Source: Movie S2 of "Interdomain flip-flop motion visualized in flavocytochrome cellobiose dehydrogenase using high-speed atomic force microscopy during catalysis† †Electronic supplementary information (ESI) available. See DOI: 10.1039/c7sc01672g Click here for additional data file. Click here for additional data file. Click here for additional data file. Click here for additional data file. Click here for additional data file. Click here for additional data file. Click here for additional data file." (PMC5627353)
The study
The authors use high-speed atomic force microscopy (HS-AFM) to image single molecules of cellobiose dehydrogenase from the fungus Phanerochaete chrysosporium (PcCDH). This enzyme has a FAD-containing dehydrogenase (DH) domain and a heme-binding cytochrome (CYT) domain joined by a long flexible linker. Deglycosylated, FAD-bound enzyme lacking its heme is attached to a flat gold surface carrying linked heme, a design meant to anchor it through the CYT domain.

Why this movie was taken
It is one of a series recorded without cellobiose (the substrate), with 50, 100, 150 or 200 μM, and after its removal. This one has 50 μM, as printed in the first frame. Single panel, purified protein, no fluorescent marker: colour reports surface height (brighter should be higher; the height scale is not shown in the frames). Field 300 × 180 nm, axes in nm; 300 ms per frame, printed clock 0 to 73.5 s, playback 4.52x. Individual molecules and domains are not labelled in the frames shown.

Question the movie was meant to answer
How do the shape and position of individual anchored enzyme molecules behave over time at this cellobiose concentration?

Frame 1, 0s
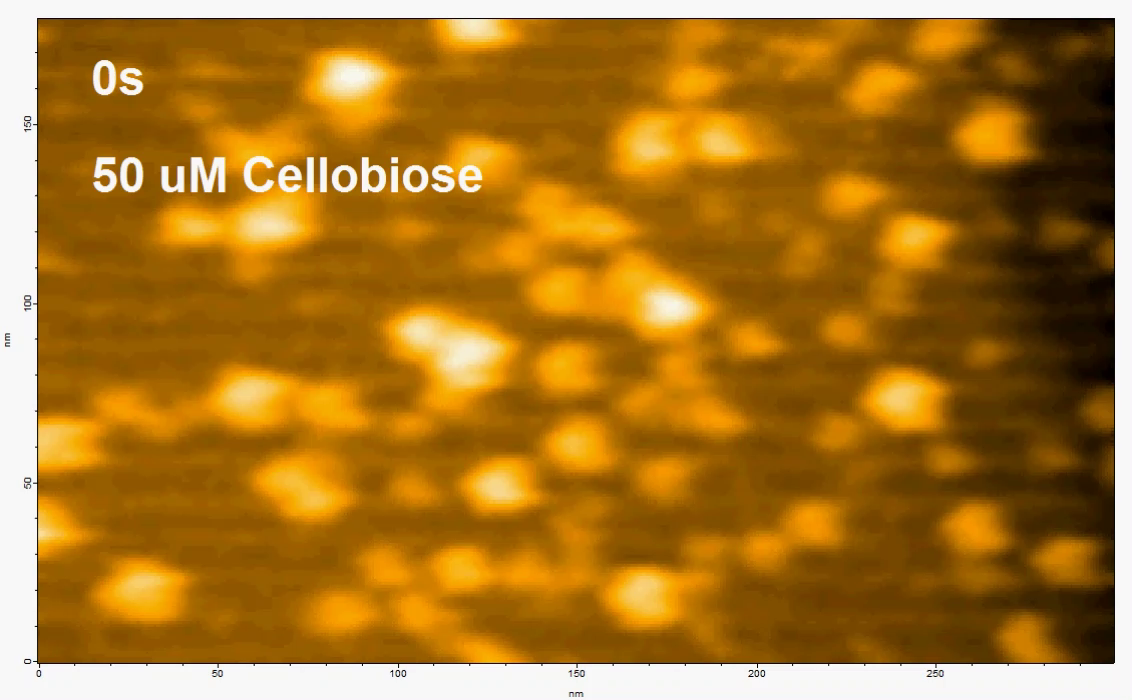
Each molecule here is a two-part electron relay. In solution, the DH domain oxidises cellobiose to its lactone, storing two electrons on FAD. It then passes them one at a time to the heme in CYT, which in the fungus can reduce the polysaccharide monooxygenases that attack cellulose. Other structural work shows the linker letting the domains close for transfer and open so that CYT can reach its partner. Here CYT should be held by heme linked to the gold, leaving DH free to swing on its tether, and the gold may also accept electrons. The experiment asks whether 50 μM substrate, the lowest non-zero dose in the series, alters that mobility.

At this first moment the enzymes are well dispersed but crowded in places. Many appear as single compact mounds about 15–25 nm across, wider than the protein itself because the tip broadens them. Others form elongated or two-lobed shapes with peaks roughly 10–20 nm apart, which could be one opened enzyme or two neighbours. Tall and low features coexist, probably reflecting different orientations, domain arrangements or incomplete molecules, although the background falls away along one edge, so heights there are not directly comparable. Cellobiose is already present, so this is not a pre-substrate baseline, and one frame cannot reveal motion or turnover.

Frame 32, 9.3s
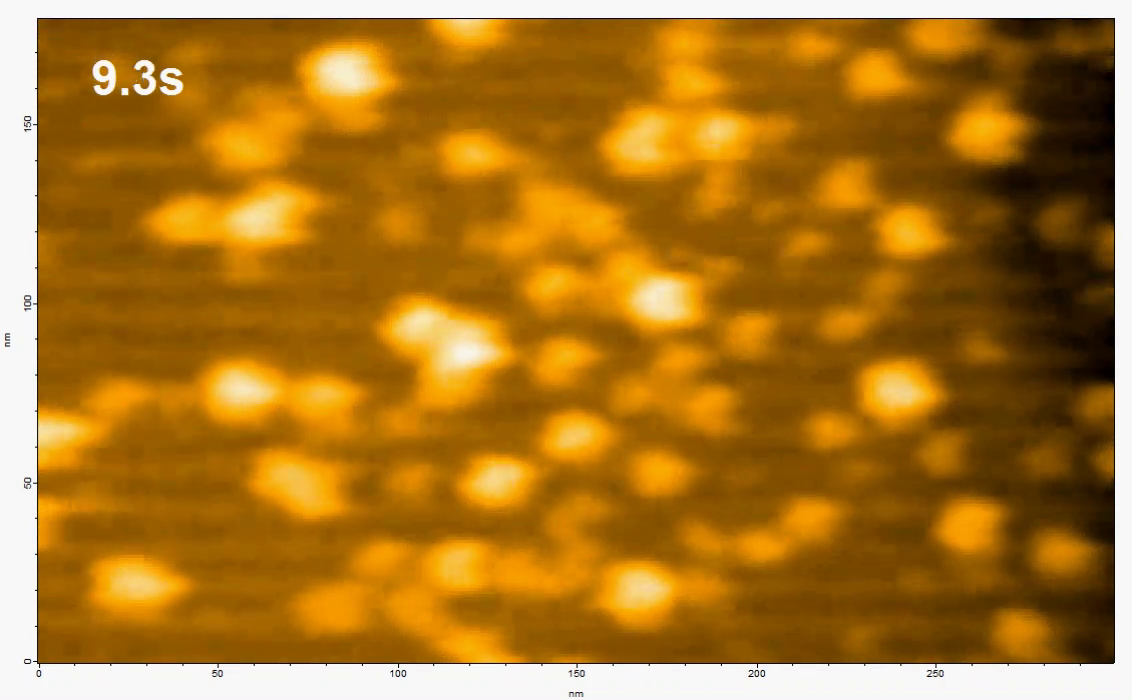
The enzymes stay anchored through these nine seconds, and none clearly detaches, hops to a new site or converts between a compact and an opened shape. Nearly all the mounds shift together by about 2–3 nm in the same direction. That is drift of the scan, not enzymes walking over the gold, and it also carries one mound partly out of the field.

The two-lobed objects keep their peak spacing and orientation. They could be neighbouring molecules or enzymes whose domains stay apart, and their persistence does not decide between these. Outlines do flicker: a low protrusion beside one lobed pair fades and returns, and faint patches come and go. This could be a DH domain swinging on its linker, but scan noise and tip contact would look similar.

Stillness does not mean inactivity. In solution CDH can complete several turnovers per second, so domain movements during catalysis could be too fast or too small for 300 ms frames.

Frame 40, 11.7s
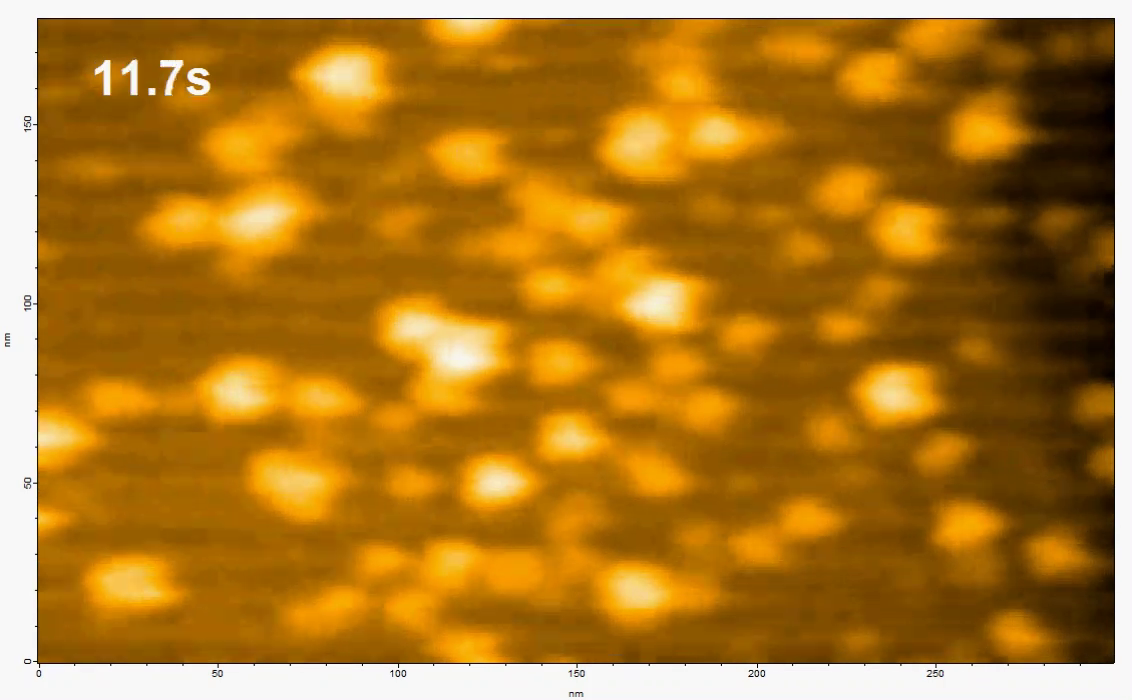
The enzymes remain anchored and keep their shapes over these 2.4 seconds. The tall mounds, the two-lobed objects and most low neighbours hold their relative positions, apart from another nanometre or two of shared drift, and no molecule clearly leaves, arrives or switches between compact and extended.

The exception is some low, ragged material beside one two-lobed pair and near a tall mound. It appears as broken streaks at first and has largely faded by the end. Because the tip builds each frame line by line, streaks suggest something moving faster than one frame: perhaps a DH domain swinging on its linker, or a weakly held molecule. Tip contact could also produce them, and no repeated pattern ties them to catalysis.

So at 50 μM most molecules, including possible open forms, stay put for seconds. Without the zero-substrate movie, this cannot show whether cellobiose changes mobility.

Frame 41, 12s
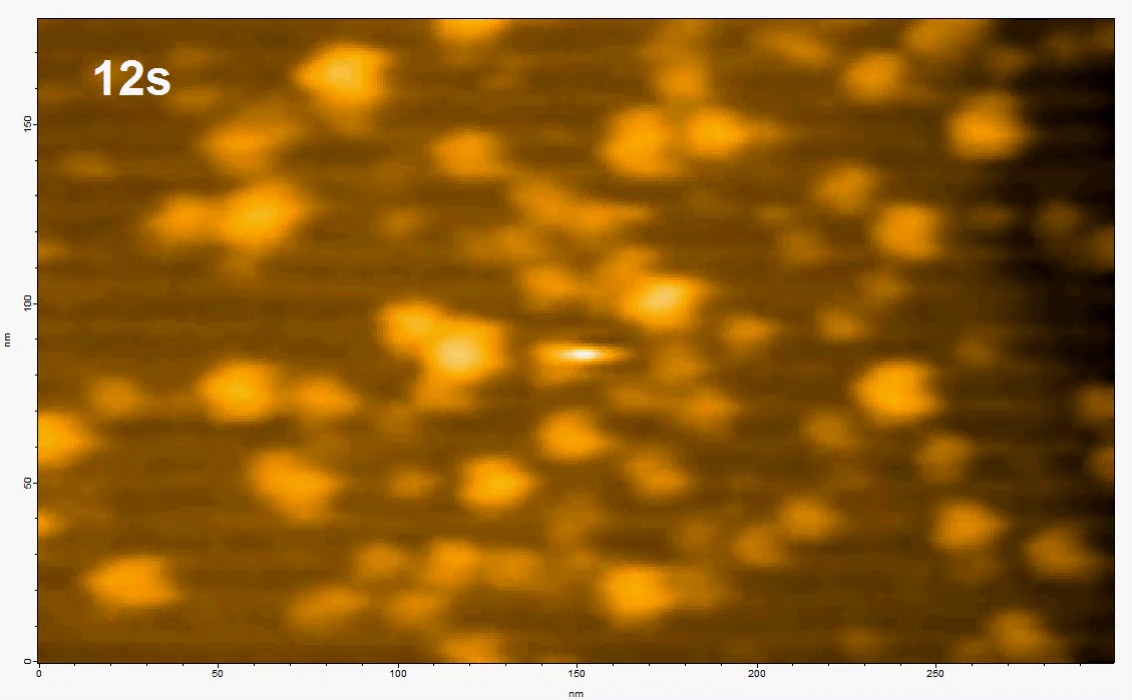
One enzyme appears to have been disturbed while the tip was passing over it. The medium-height mound between the tall two-lobed object and its neighbours was rounded at 11.7 s. Now only its lower part remains, ending in a narrow spike that is the tallest feature in the field, with bare background beyond. The spike spans only a few scan lines, so it probably lasted on the order of ten milliseconds.

The molecule may have swung its DH domain up on the linker, or the whole enzyme may have lifted or come loose. The tip could have pushed or briefly picked it up, or the spike could be a feedback error. Nothing ties this single event to cellobiose turnover, and later frames must show whether the enzyme is still anchored.

The other molecules keep their places and outlines. Their shared dimming probably reflects the height scale stretching to include the spike, not a collective collapse.

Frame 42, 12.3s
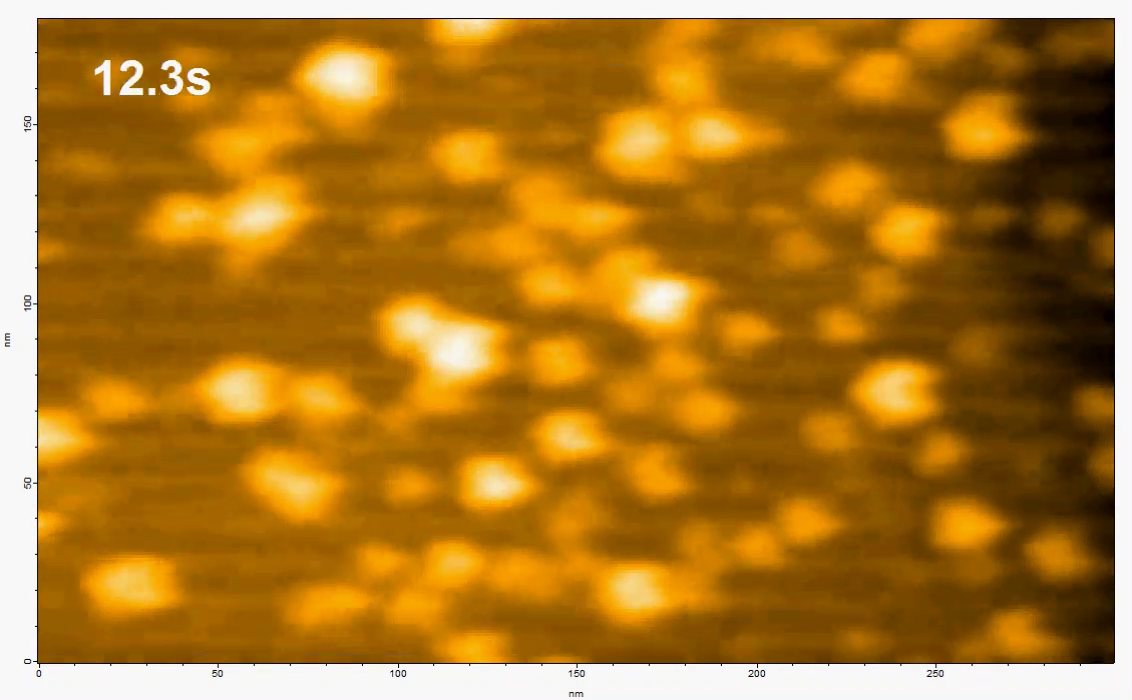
The disturbed enzyme is back in place, so whatever happened at 12 s was reversible and did not remove it from the gold. A rounded, medium-height mound again stands between the tall two-lobed object and its neighbours, within a few nanometres of the truncated remnant. This makes permanent detachment unlikely. A new molecule landing on the same spot within one 300 ms frame is possible but much less likely.

The simplest molecular reading is that the enzyme stayed tethered while its mobile part, probably DH on the linker, was displaced and then settled back. The tip may have caused that displacement, and a brief tip or feedback error over an unmoved enzyme would also fit. One excursion cannot be assigned to cellobiose turnover.

The other molecules regain their apparent height together without changing position or outline, which supports the earlier view that their dimming came from rescaling around the spike.

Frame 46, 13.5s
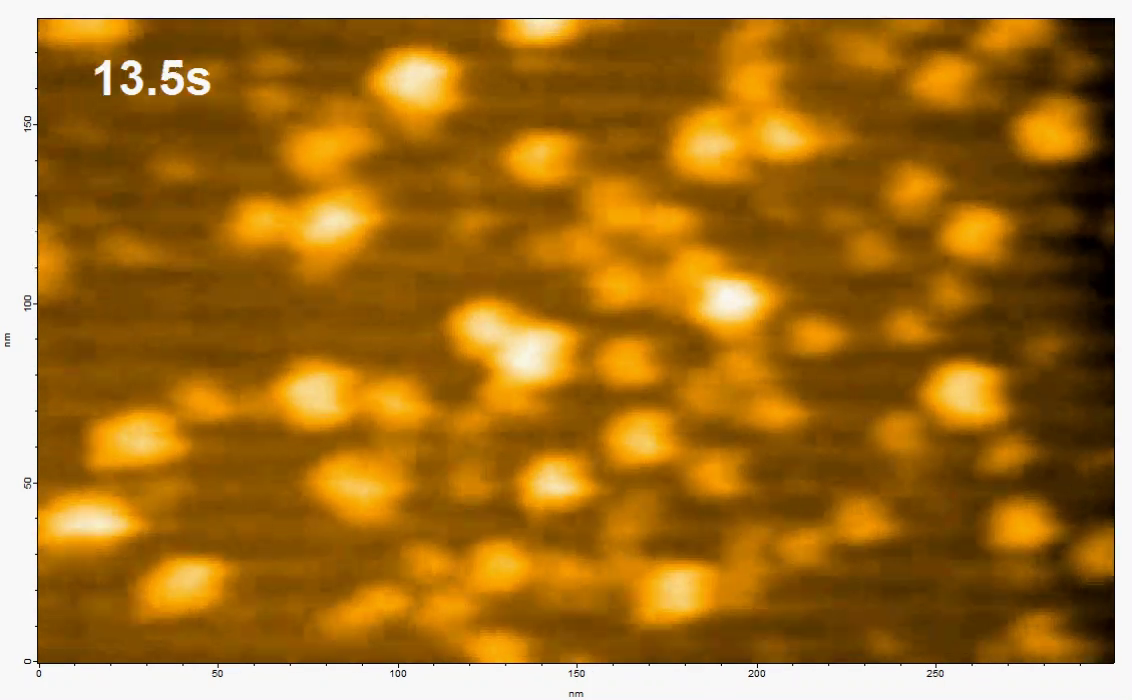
The enzymes remain bound to the gold and keep their arrangement, while the scanned area moves across them. They hold their relative positions until 13.2 s, then nearly all appear shifted the same way by 13.5 s. The shift is about 6 nm at the bottom of the field and about 20 nm from the middle upward, as expected if the scan offset changed while the frame was being drawn line by line. Independent molecules would not move in such an orderly gradient.

The tall mounds newly exposed at one edge are probably enzymes that were previously cut off there, not new arrivals, and those lost at the opposite edge have not detached. The shift also distorts shapes: an elongated, lobed mound in the lower part now looks rounder, so it should not be read as an open enzyme closing.

The previously disturbed enzyme stays intact, favouring a transient excursion or tip error over lasting damage. No substrate-driven movement can be separated here.

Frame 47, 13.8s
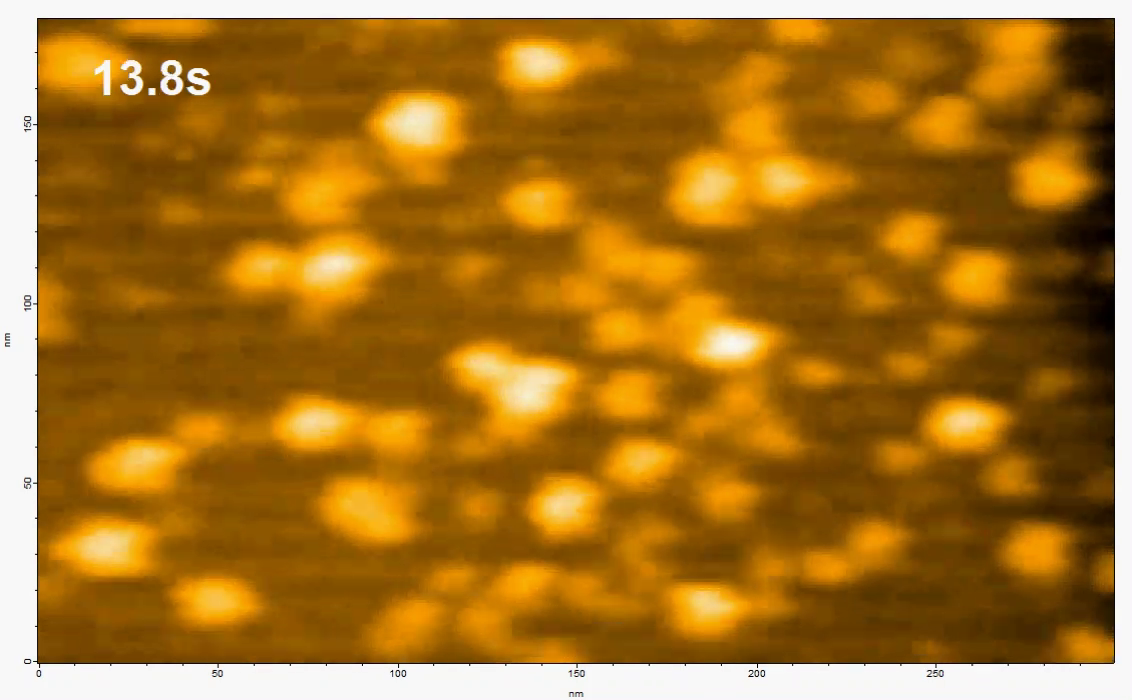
The enzymes stay anchored and keep their neighbours. The apparent movement is a further stage of the scan shift, not mobility on the gold. Nearly every molecule is displaced along the slow scan direction, by about 5 nm at the bottom of the field and 12 nm near the top. The sideways offset now reaches the bottom molecules, by 7–9 nm, and is almost nil from the middle upward, where it was already complete at 13.5 s. The mounds appearing at the top were mostly cut off there before, so they are not newly bound enzymes.

This uneven shift squeezes the image vertically, so several tall mounds look flatter without any need for a domain rearrangement. The lower lobed mound that had looked rounder is slanted and elongated again, supporting distortion rather than an open enzyme closing. The tall two-lobed object keeps both peaks, and the formerly disturbed enzyme beside it remains intact. DH movements of a few nanometres could be hidden here.

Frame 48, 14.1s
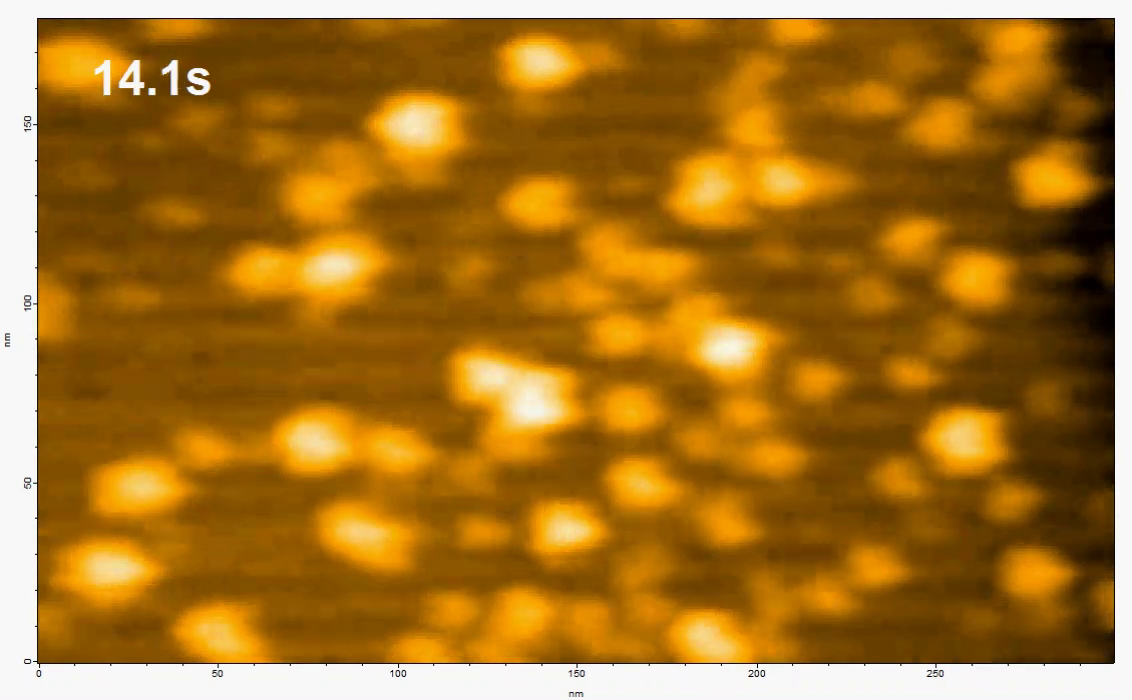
The enzymes remain anchored, and the apparent movement is the tail of the scan shift rather than travel over the gold. Molecules in the upper part of the field hardly move, while those below are displaced together along the slow scan direction, by about 4 nm near the tall two-lobed object and about 10 nm at the bottom. The upper part had already made this movement at 13.8 s, so the lower half is only catching up.

As the squeezed part of the image re-expands, several flattened mounds look fuller, and a ragged low patch resolves into three separate low mounds. These are probably molecules or exposed domains that were already there, not an enzyme opening. The two-lobed object keeps both peaks and the formerly disturbed enzyme beside it stays intact, so neither shows lasting damage. No molecule-specific movement stands out that could be assigned to cellobiose, though small DH swings could still be hidden.

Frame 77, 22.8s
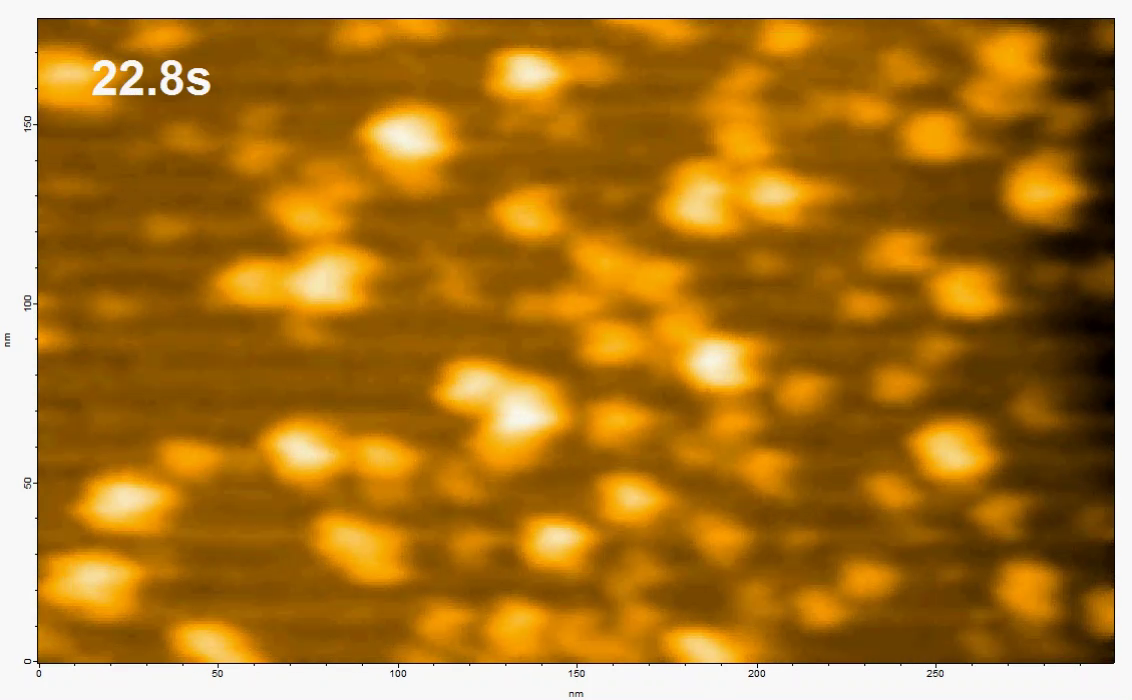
The enzymes spend these nine seconds essentially where they are bound, with no clear detachment, landing or switch between compact and extended form. After the abrupt scan shift, only slow drift remains. The molecules edge up together by about 1 nm, then reverse, ending roughly 3 nm from their starting positions along both axes while keeping their spacing. Independent diffusion on the gold would scramble that spacing.

The tall two-lobed object keeps both peaks, and the once-disturbed enzyme beside it remains in place, so that excursion caused no visible lasting damage. At 20.1 s a narrow streak about 40 nm long runs past low molecules that look unchanged in the next frame. It is too long for one enzyme, so the tip probably dragged loose material or lost tracking, and the spike at 12 s could have had a similar cause.

The least stable features are low ones. A faint patch beside one low mound seems to join it through a weak bridge for a few seconds, then separates and dims. A DH domain swinging on its linker could do this, but so could a loosely held fragment or tip noise. At 50 μM, then, any catalytic motion is too small, brief or rare to stand out here.

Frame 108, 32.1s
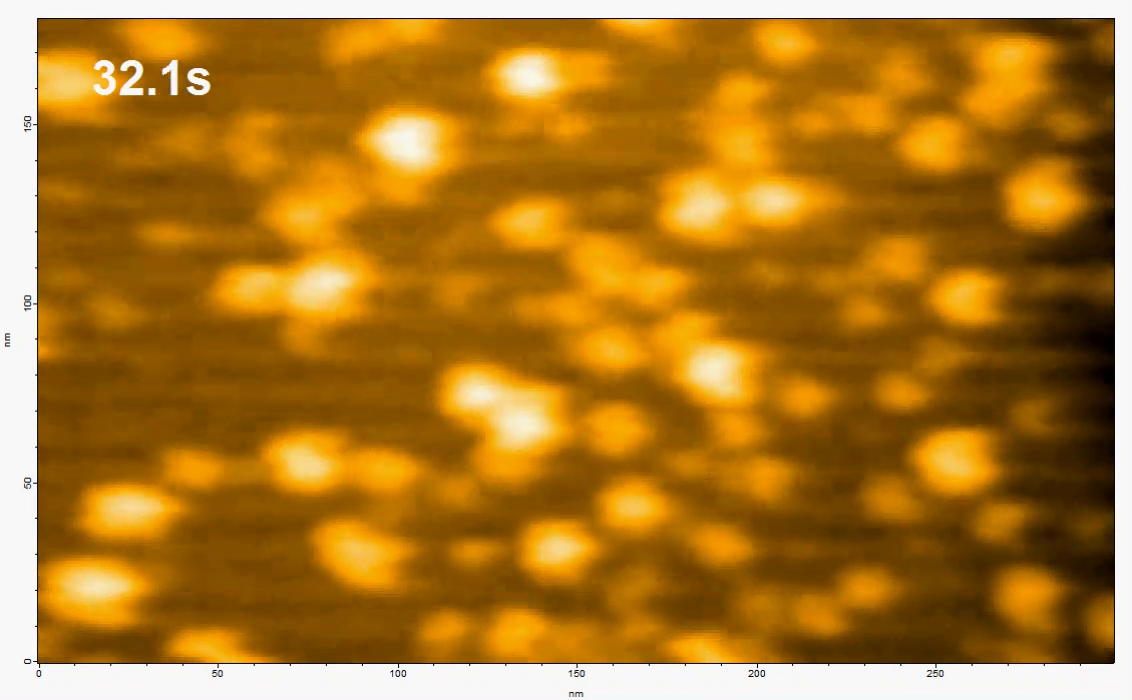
The enzymes stay bound and keep their arrangement for another nine seconds. Their common motion is slow drift, first a few nanometres along the slow scan direction and then partly back, leaving most molecules about 2–3 nm from where they began. No molecule with a settled place clearly leaves, lands or switches between compact and extended form.

The tall two-lobed object keeps its peak spacing of about 15 nm, but its height balance changes. The lower lobe is taller for most of the interval, while over the last second or two the other lobe rises to within a few per cent of it. One domain or neighbouring molecule may have tilted slightly, but this late change could equally be tip-contact noise and needs to persist to count.

Low material remains the most changeable. Beside a medium-height molecule near the sloping edge, a compact patch appears about 24 nm away at 24.9 s and is a thin streak one frame later. Another lies about 15 nm away at 29.7 s and is gone in the next frame. The nearer one could be a DH domain on its linker. The farther one is hard to reach on a single tether, so a loose fragment or a briefly held protein is at least as likely. Without directed or repeated motion, neither can be linked to turnover.

